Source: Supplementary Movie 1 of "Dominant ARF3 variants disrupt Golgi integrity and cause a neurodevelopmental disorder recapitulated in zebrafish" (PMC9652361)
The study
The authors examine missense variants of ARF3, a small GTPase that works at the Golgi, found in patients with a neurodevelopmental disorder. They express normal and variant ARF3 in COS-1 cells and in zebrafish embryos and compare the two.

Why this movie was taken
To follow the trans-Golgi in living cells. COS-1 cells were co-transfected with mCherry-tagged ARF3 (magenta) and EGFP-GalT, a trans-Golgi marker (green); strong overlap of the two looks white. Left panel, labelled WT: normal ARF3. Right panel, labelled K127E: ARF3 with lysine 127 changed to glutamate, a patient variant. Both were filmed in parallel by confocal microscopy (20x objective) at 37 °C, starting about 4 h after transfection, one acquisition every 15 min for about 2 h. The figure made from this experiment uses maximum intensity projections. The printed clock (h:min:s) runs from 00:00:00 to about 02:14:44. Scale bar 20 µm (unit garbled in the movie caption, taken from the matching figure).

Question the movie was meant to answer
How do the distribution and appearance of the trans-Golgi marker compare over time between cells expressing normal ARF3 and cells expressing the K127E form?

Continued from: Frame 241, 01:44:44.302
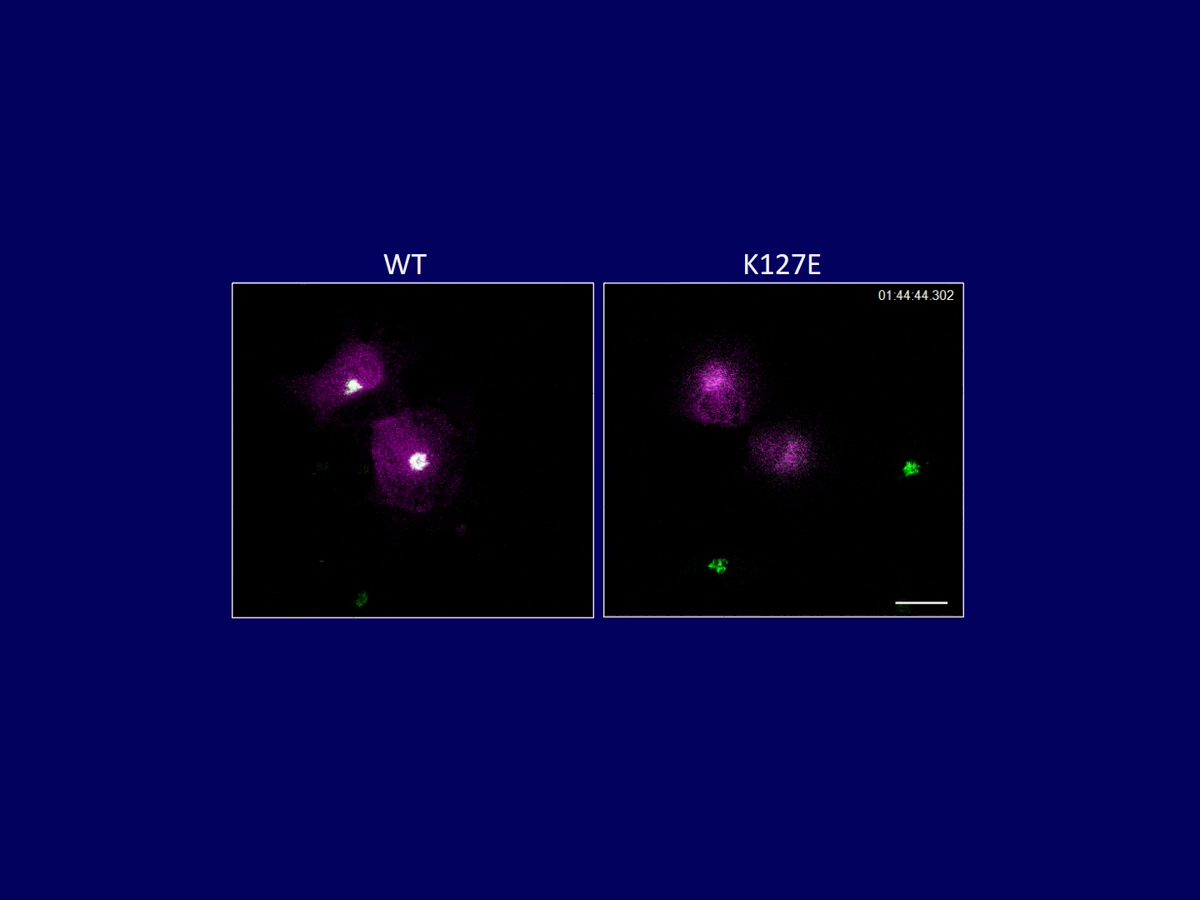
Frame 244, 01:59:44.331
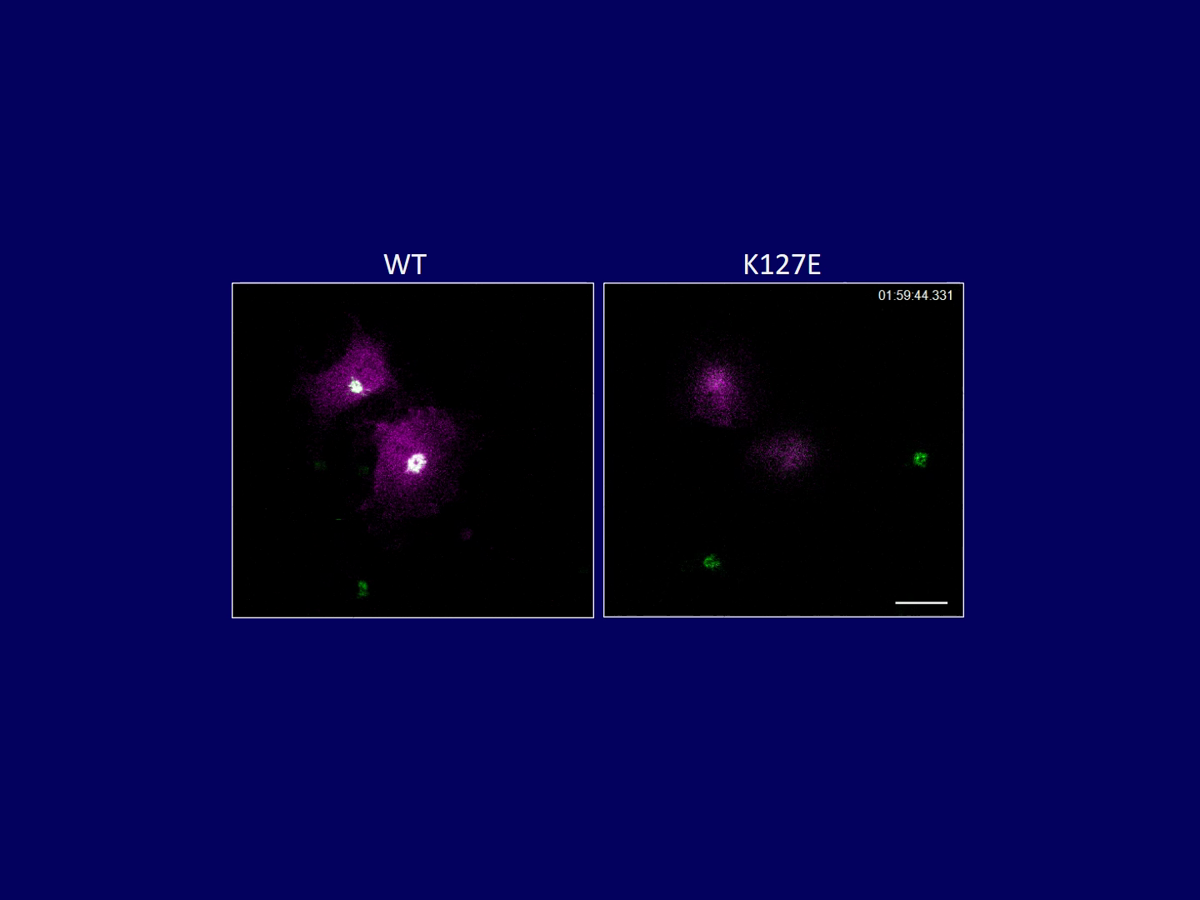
The whole K127E field dims, so the fading of the variant cells is probably not specific to them. ARF3 and GalT each fall by about half in both K127E cells, and the two GalT-only neighbours lose about two fifths of their GalT in the same interval. A shared loss of this kind fits the cells slipping out of the sampled depth better than ARF3 degradation. What remains in each variant cell is still densest at its centre, with weak GalT alongside ARF3, and edges that were crisp now look blurred. The dark gaps along the upper cell's nucleus are no longer visible, so they give little support to stable vacuoles. The neighbours still hold GalT in compact, ring-like Golgi, so dimming alone does not produce the diffuse variant pattern.

The wild-type field does not dim, and ARF3 there keeps rising. The upper wild-type cell extends a pointed margin and the lower one turns its rounded edge angular, with a faint extension at its base. The lower cell's Golgi reopens into a ring while the upper's stays a tight cluster, both retaining GalT with ARF3. Ring opening and closing is thus repeated, ordinary remodelling here.

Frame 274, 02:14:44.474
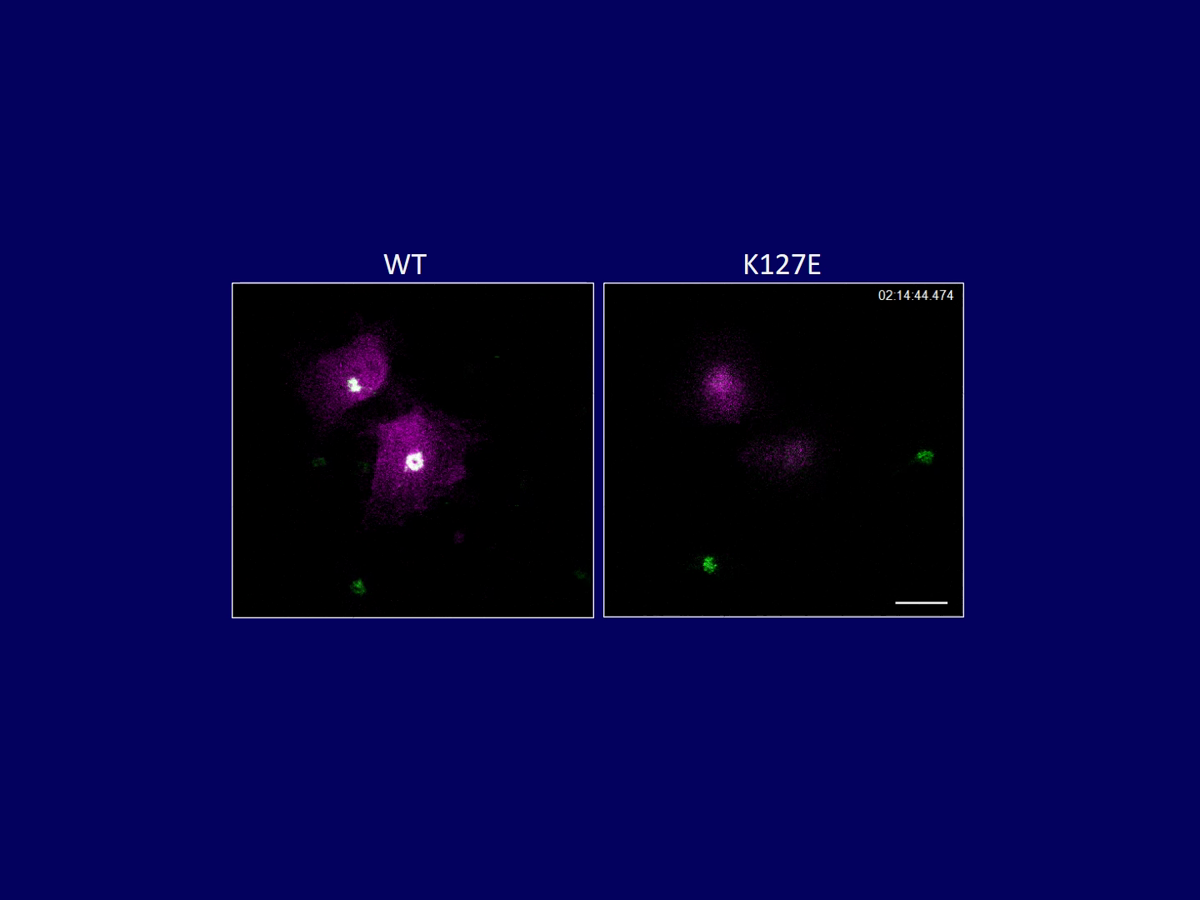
The K127E cells end the movie without a recognisable GalT-rich Golgi. The upper cell's ARF3 now holds level as a rounded haze, while the lower cell fades a little further to a weak patch with a faint extension to one side. GalT is very dim in both but still weakly peaked with ARF3. One GalT-only neighbour recovers much of its brightness as its Golgi gathers into a denser cluster, although the other stays dim. Recovery argues against bleaching, and shifting depth is the likelier reason for the fading, perhaps with rounding of the variant cells; ARF3 loss is not shown.

The lower wild-type cell pushes out an angular margin and keeps its Golgi as a clear ring. The upper one rounds its pointed edge around a compact Golgi with a short tail, and both keep GalT with ARF3. Across two hours, ARF3 rises three- to fourfold or more in the wild-type cells without dispersing their Golgi. By now the lower one carries more ARF3 signal than either K127E cell had when filming began, so dose alone looks a weak explanation, if the two panels share a display scale. The K127E cells hold plenty of GalT but never pack it into a compact Golgi. That fits disturbed ARF3 cycling impairing GalT retention or delivery, though with only two cells per genotype.

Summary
ARF3 cycles between the cytosol and trans-Golgi membranes, where its GTP-bound form recruits coats for vesicle budding. GalT resides there because membrane recycling retains it. K127E alters the motif that holds the guanine base and probably disturbs this cycle.

In both wild-type cells, GalT and ARF3 stay together in compact juxtanuclear Golgi from 00:00 to 02:14. These Golgi loosen, open into rings and close again, while the cells spread and their ARF3 rises three- to fourfold or more, in the cytosol and on the Golgi, probably through continued synthesis.

Both K127E cells already lack a compact Golgi at 00:00. They contain about 2.5 to 3 times as much GalT signal as the wild-type cells, but as a haze with a soft juxtanuclear peak, where ARF3 also peaks, and a faint rim around the nucleus. Their ARF3 rises until about 00:59 without GalT gathering. From 01:29 both proteins fade together, and GalT-only neighbours in that field dim too, while keeping compact or clustered Golgi throughout.

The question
The movie answers this for the difference in distribution. From 00:00 to 01:14, a small area of equal size holds about three quarters or more of the GalT in each wild-type cell but only about a quarter in each K127E cell. So the variant cells do not lack GalT; they fail to pack it. The frames from 01:29 agree but are weaker evidence, because the whole K127E field loses signal, probably through a shift of sampled depth with possible cell rounding.

The onset is not captured, so the movie cannot show whether a formed Golgi dispersed or GalT never gathered. Each genotype has only two cells. ARF3 starts higher in the K127E cells, but by 02:14 the lower wild-type cell exceeds their starting level with an intact Golgi, which weakens a simple dose explanation if the panels share a display scale. Altered ARF3 cycling is inferred, not seen.

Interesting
1. GalT in the K127E cells forms a faint nuclear rim within a haze, clearest up to 01:14. This suggests that some enzyme sits in the ER, as after brefeldin A blocks ARF activation (PMC5879097). I am confident of the haze, moderately sure of the rim, less so of the ER. An ER marker with high-resolution imaging, and photobleaching of GalT, would test it.

2. ARF3-K127E and GalT share the juxtanuclear peak, so the variant may sit on loosened Golgi membranes, not on a GalT-free compartment. Recycling endosomes or thicker cytoplasm could contribute. TGN46, GM130 and Rab11 co-labelling, with FRAP of ARF3, would separate these.

3. Apparent shrinkage of the K127E cells from 01:29 may be mostly optical. In fibroblasts, loss of adhesion itself lowers Arf1 activity and disperses GalT (PMC10187640), but here the diffuse GalT precedes any rounding. Matched z-stacks with a membrane dye and a death reporter would show whether the cells retract.

4. One GalT-only neighbour's Golgi opens into pieces at 01:14 and gathers by 01:29 without losing GalT. This suggests reversible ribbon unlinking, though orientation could contribute. I am moderately sure. Faster 3D imaging with nocodazole or dynein inhibition would test whether microtubule motors drive the gathering.

